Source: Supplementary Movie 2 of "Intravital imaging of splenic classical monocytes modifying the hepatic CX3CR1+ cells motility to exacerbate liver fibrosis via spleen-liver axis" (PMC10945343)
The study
The authors induce liver fibrosis in mice with repeated injections of carbon tetrachloride (CCl4; corn oil as control), and ask how CX3CR1+ cells (mostly monocytes and macrophages) of the liver and spleen are involved, using spleen removal, cell transfer and live imaging.

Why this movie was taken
To compare four groups of CX3CR1-GFP/+ mice: Oil+Sham (top left), Oil+Spx (top right), CCl4+Sham (bottom left), CCl4+Spx (bottom right). Spx is splenectomy; sham is the same surgery without removing the spleen. The exposed liver of anaesthetised mice was filmed 24 h after surgery with a spinning disk confocal, 20x objective. Green: CX3CR1-GFP cells; red: hepatic vessels (injected anti-CD31-AF647). Each panel has its own clock (apparently min:s), from 00:00 to about 17 min (oil) or 20 min (CCl4), so steps differ between rows. Scale bar 50 µm.

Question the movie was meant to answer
What do CX3CR1-GFP cells in the liver look like and how do they behave over time, and does this depend on treatment or on the spleen?

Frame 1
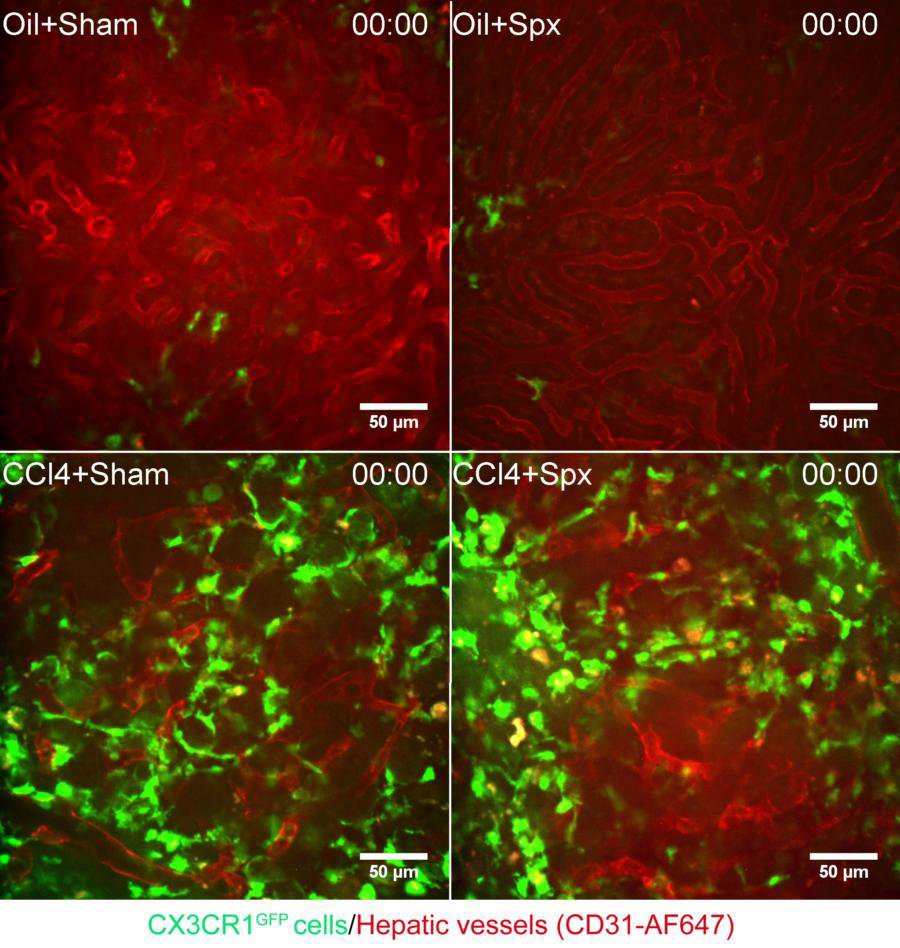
The liver's blood percolates through sinusoids, thin endothelial channels between plates of hepatocytes, and here anti-CD31 outlines that endothelium. GFP reports activity of the Cx3cr1 locus, mainly in monocytes and monocyte-derived macrophages. From other work, resident Kupffer cells lack it, while macrophages just under the liver capsule express it (PMC7527534), so a healthy lobule should look sparsely populated. Repeated CCl4 injures hepatocytes that metabolise it, and the damage recruits monocytes, which can become macrophages that promote or resolve scarring. The spleen stores monocytes, so its removal tests whether it supplies or instructs these cells.

Both oil livers fit the resting state: only a few GFP cells, some with short processes, lie among dense sinusoids. Both CCl4 livers are heavily infiltrated, with GFP cells over roughly 15–20% of the field. They crowd into clusters and cords, some curving around dark, rounded spaces. CD31 marks irregular segments of small vessels and, in each CCl4 field, the walls of one wide, dark-lumened vessel, so sinusoids look remodelled, though poorer labelling or focal depth could contribute. In CCl4+Sham many cells are elongated or branched; in CCl4+Spx more look compact. Some cells carry both signals, probably from autofluorescent debris or antibody uptake. With one field per group, a spleen effect remains tentative, and motility cannot yet be judged.

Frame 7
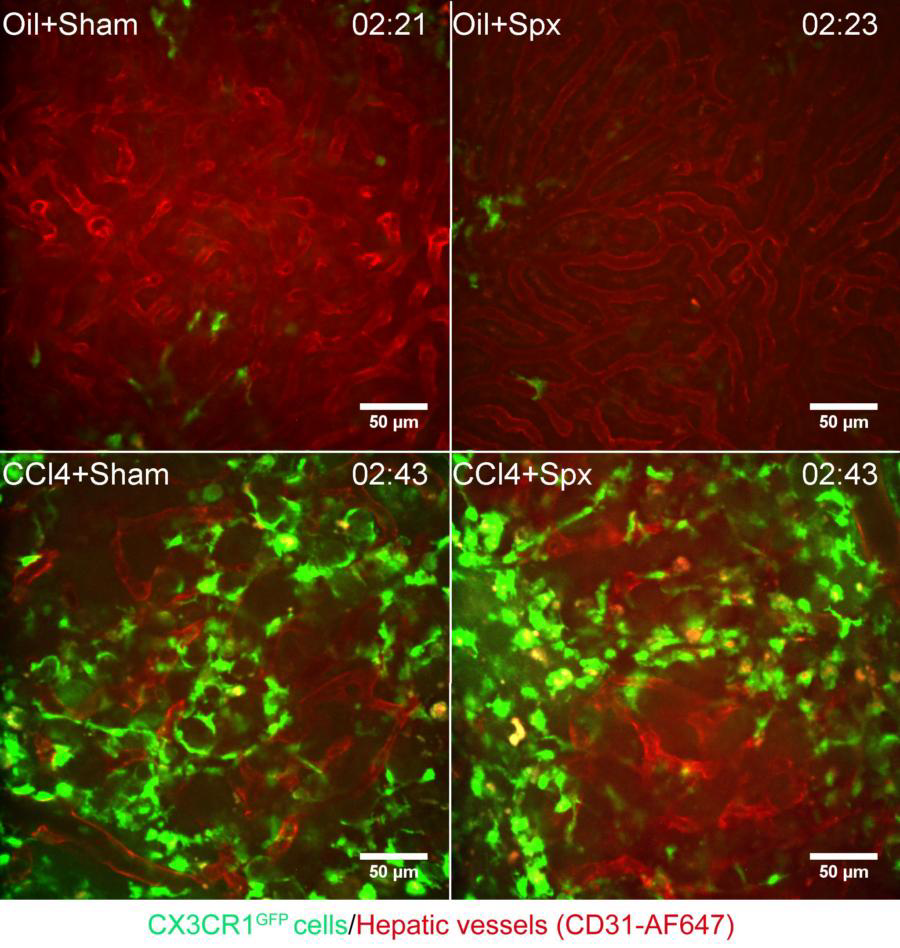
In all four livers most CX3CR1-GFP cells hold position over these two to three minutes, so they behave as tissue-settled cells rather than a travelling population. In both oil livers the sparse cells keep their places and processes beside an unchanged sinusoidal network, and the CCl4 clusters and cords persist. In other work on mouse liver, CX3CR1-GFP monocytes crawl along sinusoids at about 7 µm per minute on average (PMC4072804), which would carry a cell nearly 20 µm here; the settled cells show nothing like that. Cells swept along in the blood would mostly be missed at 23–27 s between frames.

CCl4+Sham shows two kinds of activity. A GFP-positive strand that ran from the rim of a wrapped, rounded space toward a small CD31-marked vessel parts from the rim after about a minute, and the gap widens, as a process retracting or a thin cell pulling away would do. Inside the wide vessel, a rounded GFP cell brightens against the endothelium, stays within about 3 µm for two minutes, then begins to leave the wall. It is probably an adherent blood monocyte. CCl4+Spx cells remain mostly compact, with no clear difference in tissue motility from sham.

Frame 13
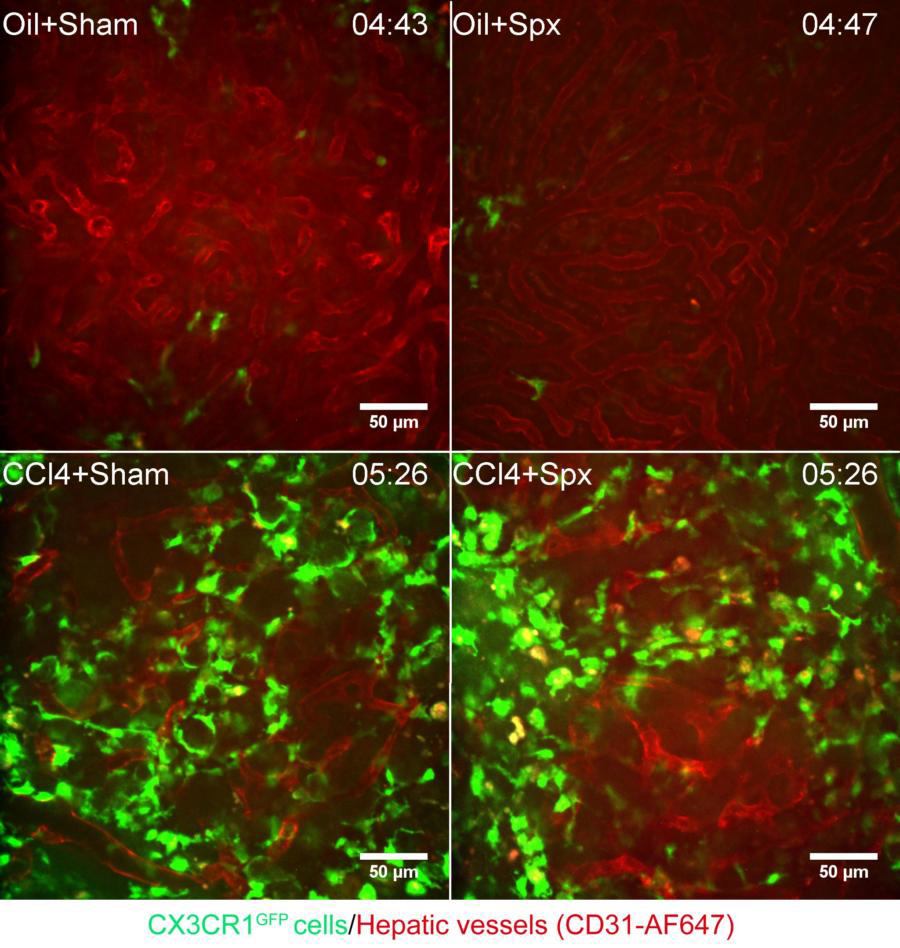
Two populations of CX3CR1-GFP cells now separate in CCl4+Sham: macrophage-like cells that reshape in place, and rounded cells that travel inside a vessel. In the wide vessel, the cell that had been held at the wall moves about 24 µm along the lumen, near 9 µm per minute. That is far too slow for free blood flow and close to the crawling of patrolling monocytes in other liver work (PMC4072804). In the tissue, a slender diagonal process beside the lower vessel segments draws back about 15 µm within a minute and a half, while the GFP-positive body at its other end thickens, so real retraction fits better than a focal slip. The strand that parted from the wrapped space shrinks to a small remnant beside its vessel. The wrapped space stays about 25 µm wide; nothing here labels hepatocytes or shows engulfment.

In CCl4+Spx the curved, dual-signal cell and its compact neighbours keep their shape and place.

In Oil+Sham, a small GFP cell appears among the sinusoids at about 03:30 and brightens, possibly a monocyte briefly held there. In Oil+Spx, a faint spot emerges likewise near the end. The other sparse cells and the vessels are essentially unchanged.

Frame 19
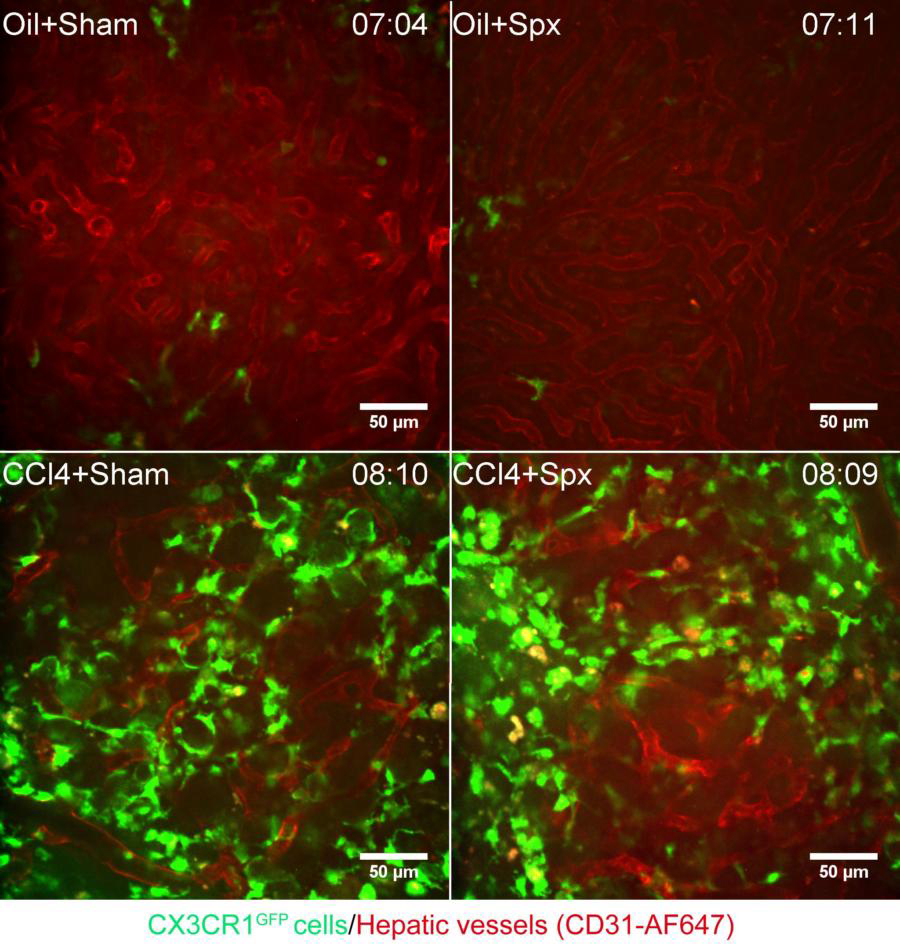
Slow crawling now shows in CCl4+Sham and in both oil livers, against a background of settled cells. In Oil+Sham, the small GFP cell that recently appeared elongates, puts out short extensions and moves about 15 µm along the sinusoids, near 6 µm per minute. It can be followed in every frame, so it is one motile cell, and its changing outline suits a crawling monocyte; another small GFP spot nearby, present from the start, stays fixed. In Oil+Spx, a comparable faint cell shifts about 7 µm, so crawling is not lost without a spleen. In CCl4+Sham, the rounded cell in the wide vessel advances another 13 µm while staying close to the endothelium. In a nearby CD31-marked capillary, a faint GFP patch condenses into a compact, rounded cell by about 06:50 and then holds still, perhaps a monocyte arresting or one entering focus.

In the tissue, the GFP-positive rim around the rounded space becomes less even and thinner along its lower arc, which suggests membrane shifting around a held target, though a slight focal change could thin one side. The space keeps its width. In CCl4+Spx the dual-signal cell and its compact neighbours stay put and keep their shape.

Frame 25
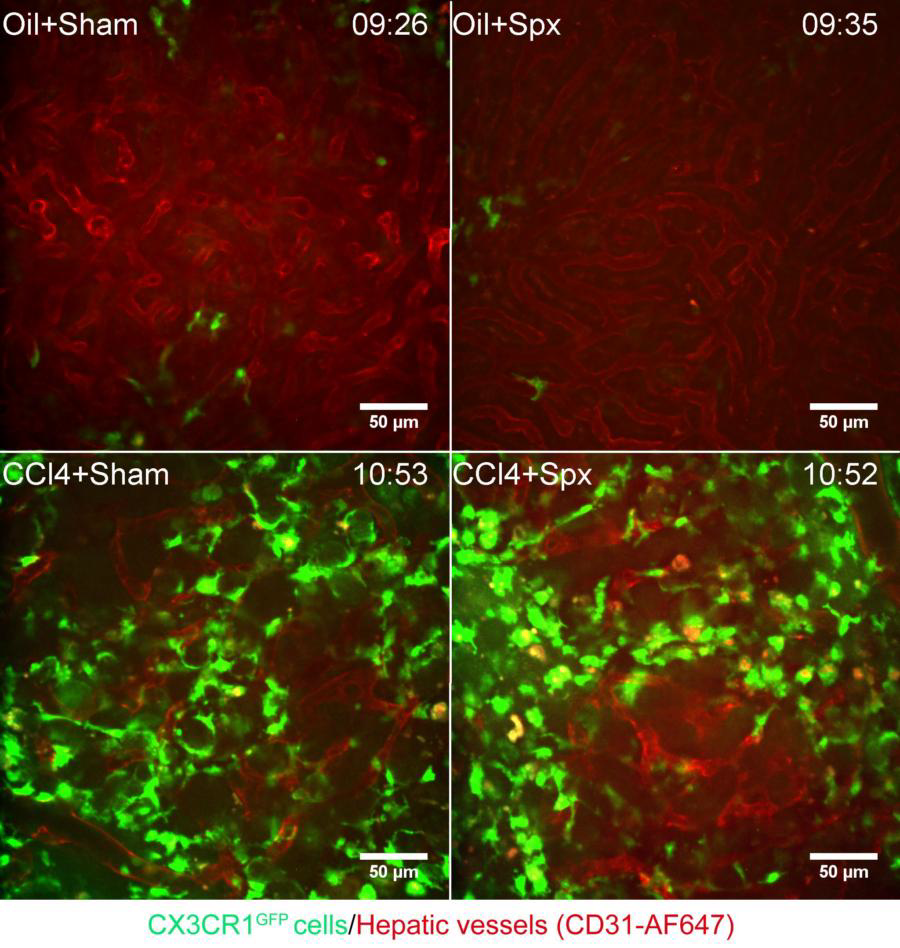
The tissue CX3CR1-GFP cells in both fibrotic livers remain settled, and the largest change, in CCl4+Spx, is better explained by tissue moving through the focal plane than by migration. At about 09:03–09:30, the cells of the central cord turn broader and rounder, a neighbouring blurred GFP patch brightens, and the CD31-marked vessel below changes outline, all in one step across the whole field, which then stays stable. Independent crawling would not reshape cells and endothelium together. The bent, dual-signal cell keeps its shape and place.

In CCl4+Sham, the rounded cell in the wide vessel stops advancing, stretches across the lumen and reaches the opposite wall, as an adherent cell exploring the endothelium might. Another round GFP cell leaves a side pocket of the vessel between frames, so some cells do depart quickly, probably carried by blood. The rim around the rounded space loses more of its sharpness, but the space does not shrink.

In Oil+Sham, the crawling cell rounds up and covers only about 9 µm. Nearby, two settled GFP cells begin to bridge the gap between them with a thin process. In Oil+Spx, the faint motile cell travels about 13 µm and then slows, while the sinusoidal network keeps its layout.

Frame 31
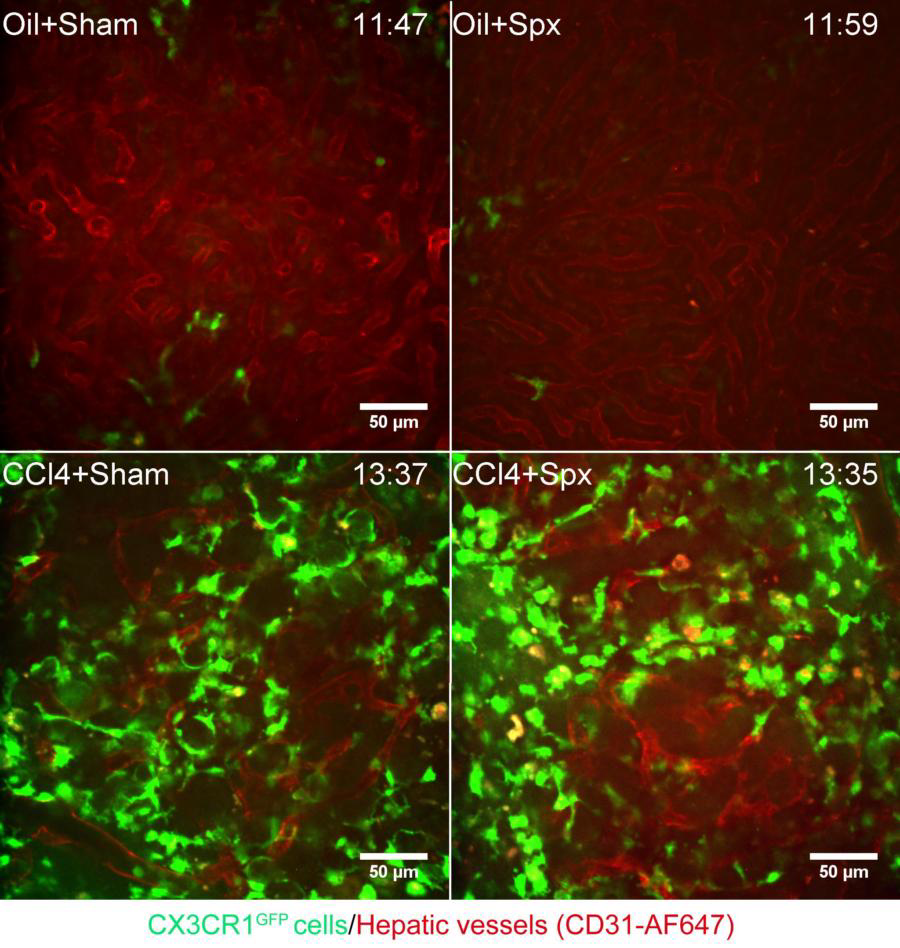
Activity in CCl4+Sham is again greatest inside the wide vessel, while tissue CX3CR1-GFP cells stay anchored. The rounded cell that crossed the lumen now crawls about 10 µm along the opposite wall, near 4 µm per minute, and flattens against the endothelium. Rounded cells that bind anti-CD31 but lack GFP also show briefly in the same lumen, so other blood cells pass through it. Beside the wrapped, rounded space, a small spindle-shaped GFP object appears between the rim and the neighbouring CD31-marked vessel, perhaps a cell process or a cell slipping into that gap. The rim itself is clearer again and the space remains open, which weakens the idea of progressive loss of grip or engulfment. The compact cell in the nearby capillary stays arrested.

In CCl4+Spx, the dual-signal cell, its neighbours and the central cord keep their shape and arrangement, so the abrupt change about two minutes before this interval has not become sustained migration.

In Oil+Sham, the crawling cell fades and is lost by about 11:00; it may have detached or left the focal plane. The process between two settled cells now spans the gap. In Oil+Spx, the faint motile cell pauses and fades nearly to background.

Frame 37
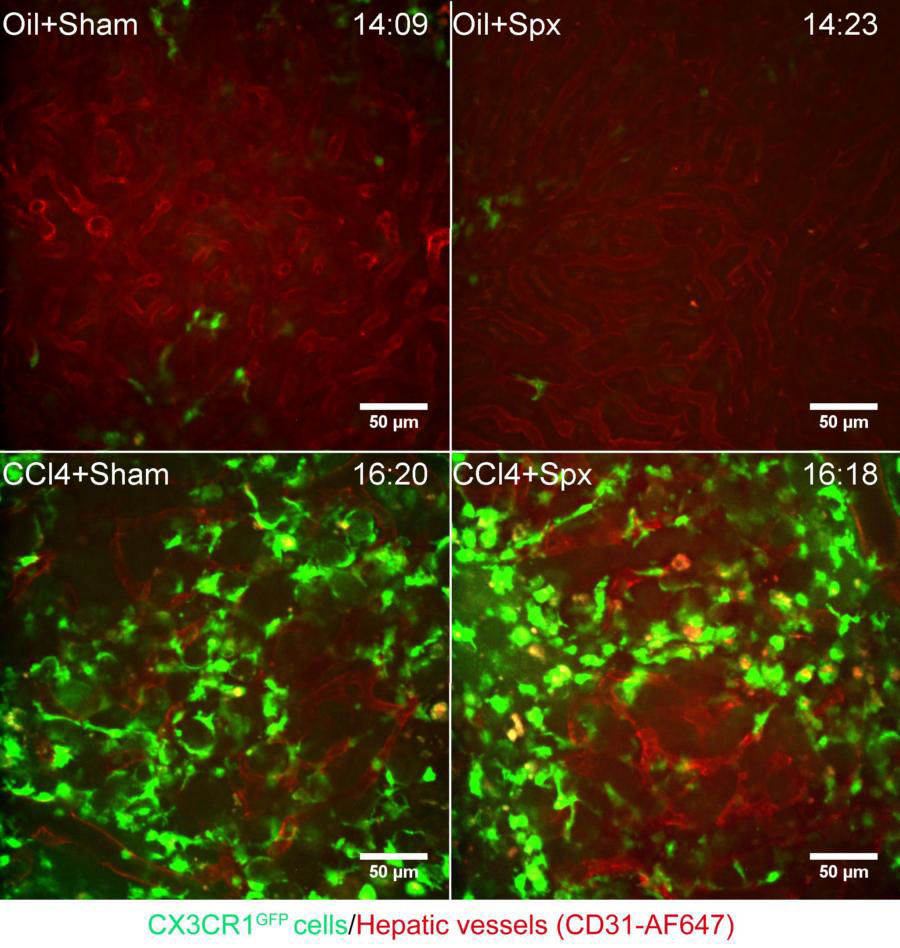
A rounded CX3CR1-GFP cell appears in the wide vessel of CCl4+Sham and crawls off along it, the fastest movement followed so far. Absent in one frame and bright in the next, 27 s later at about 14:04, it was probably captured from the blood. It reaches the endothelium, flattens, and covers about 40 µm in 2.3 minutes, near 18 µm per minute. It heads opposite to the way an earlier cell moved through this vessel. Opposed movement in one lumen cannot all be drift with flow, so at least some of it is active crawling; in other liver work the direction of monocyte crawling was also independent of blood flow (PMC4072804). The slower cell recrosses the lumen and turns back along the first wall, a hairpin path.

In the tissue, the rim around the rounded space holds and the space stays open; after more than 16 minutes this looks like stable contact, though slow uptake could outlast the movie. In CCl4+Spx, the dual-signal cell and its neighbours keep their arrangement.

In Oil+Sham, the fixed spot has stayed within about 2 µm since the start. In Oil+Spx, a GFP cell comes into view at about 12:45, some 12 µm from where the faint motile one faded, possibly the same cell. CD31 fades in all fields, probably by bleaching.

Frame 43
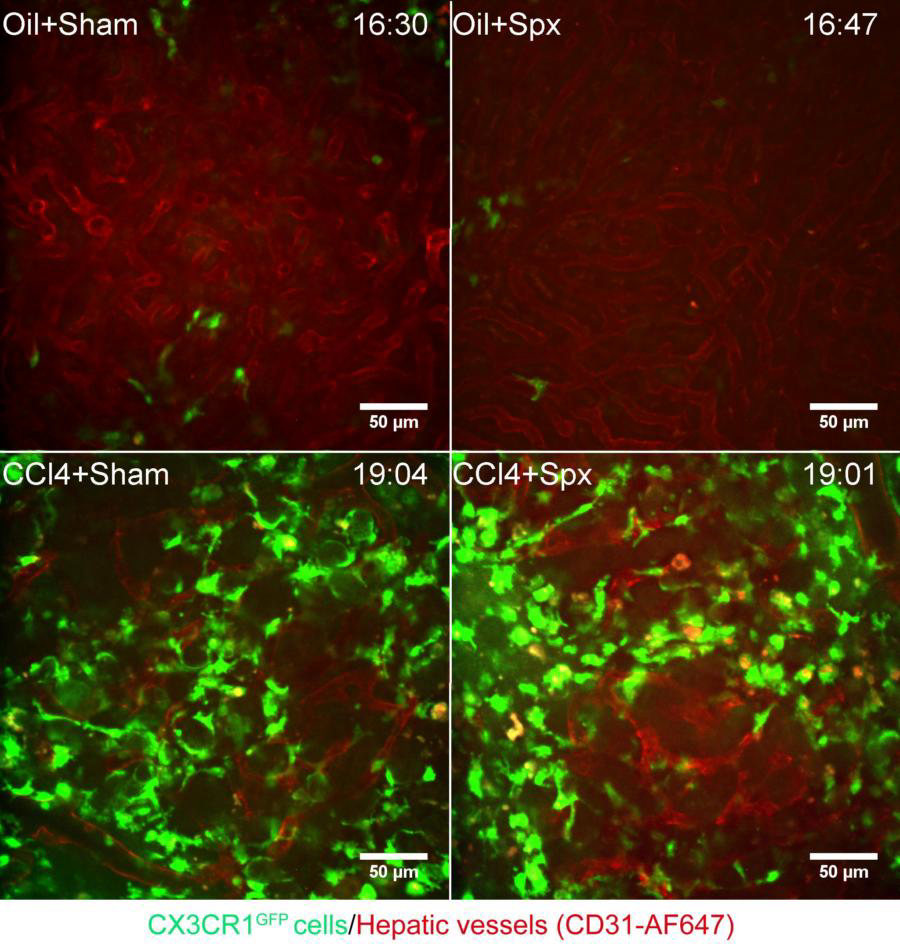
Intravascular CX3CR1-GFP cells keep crawling while tissue cells stay anchored, in both an oil and a CCl4 liver. In CCl4+Sham, the cell that had turned back moves another 15 µm along the wall of the wide vessel, near 6 µm per minute. The faster cell slows sharply, to about 3–4 µm per minute, and reaches the GFP cells packed along the wall, where it can no longer be told apart. Joining them is one way such cells could be recruited, but no crossing of the endothelium is resolved. The wrapped, rounded space stays open and its GFP-positive rim keeps about the same area, which still favours lasting contact over rapid engulfment.

In CCl4+Spx, the dual-signal cell remains a bent strip, its neighbours hold, and no cell is seen crawling in the lumen of its wide vessel. The part of that lumen in view is small.

In Oil+Sham, the fixed spot persists. In Oil+Spx, the faint cell elongates and travels about 14 µm along the sinusoids, a continuous track, and a compact, rounded GFP cell brightens beside the branched one. CCl4 changes the number and shape of tissue cells far more than their motility; splenectomy does not abolish crawling in the oil liver.

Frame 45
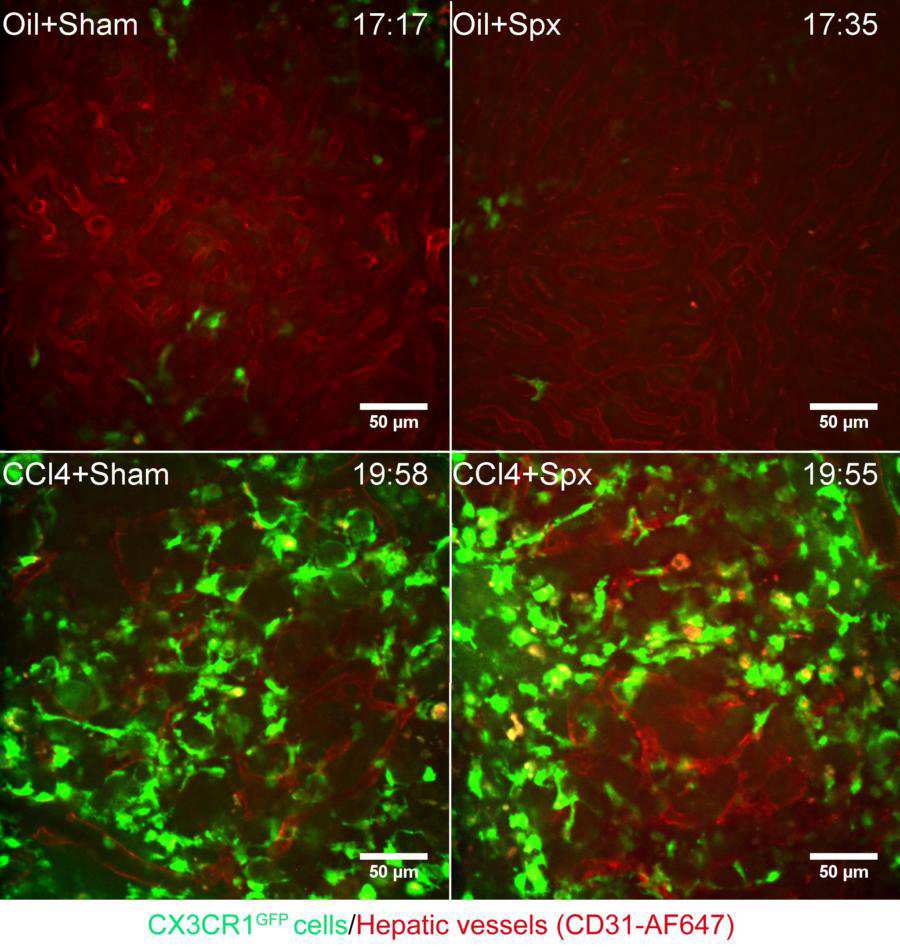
The tissue CX3CR1-GFP cells of both fibrotic livers stay anchored through the last 50 seconds, with clusters, cords and CD31-marked vessel segments holding their arrangement. In CCl4+Spx the dual-signal cell remains a bent strip in the same place. In CCl4+Sham the wrapped space stays open, so the movie ends without evidence of engulfment. The turned-back cell in the wide vessel pauses against the wall, moving less than 1 µm, as crawling monocytes do between bouts of movement, and the compact cell in the nearby capillary is still arrested.

In Oil+Spx, the faint cell among the sinusoids shifts by another 4 µm while the branched cell and other neighbours stay put, compatible with a monocyte crawling slowly along a vessel. The fixed spot in Oil+Sham persists.

Over about 20 minutes, CCl4 livers hold many more GFP cells than oil livers, nearly all settled in tissue; the travelling minority lies in vessels, seen in both oil livers and in CCl4+Sham. None was seen crawling in the CCl4+Spx vessel, but little of its lumen is in view, so one field per group cannot show whether splenectomy reduces the intravascular cells or their recruitment over hours or days.

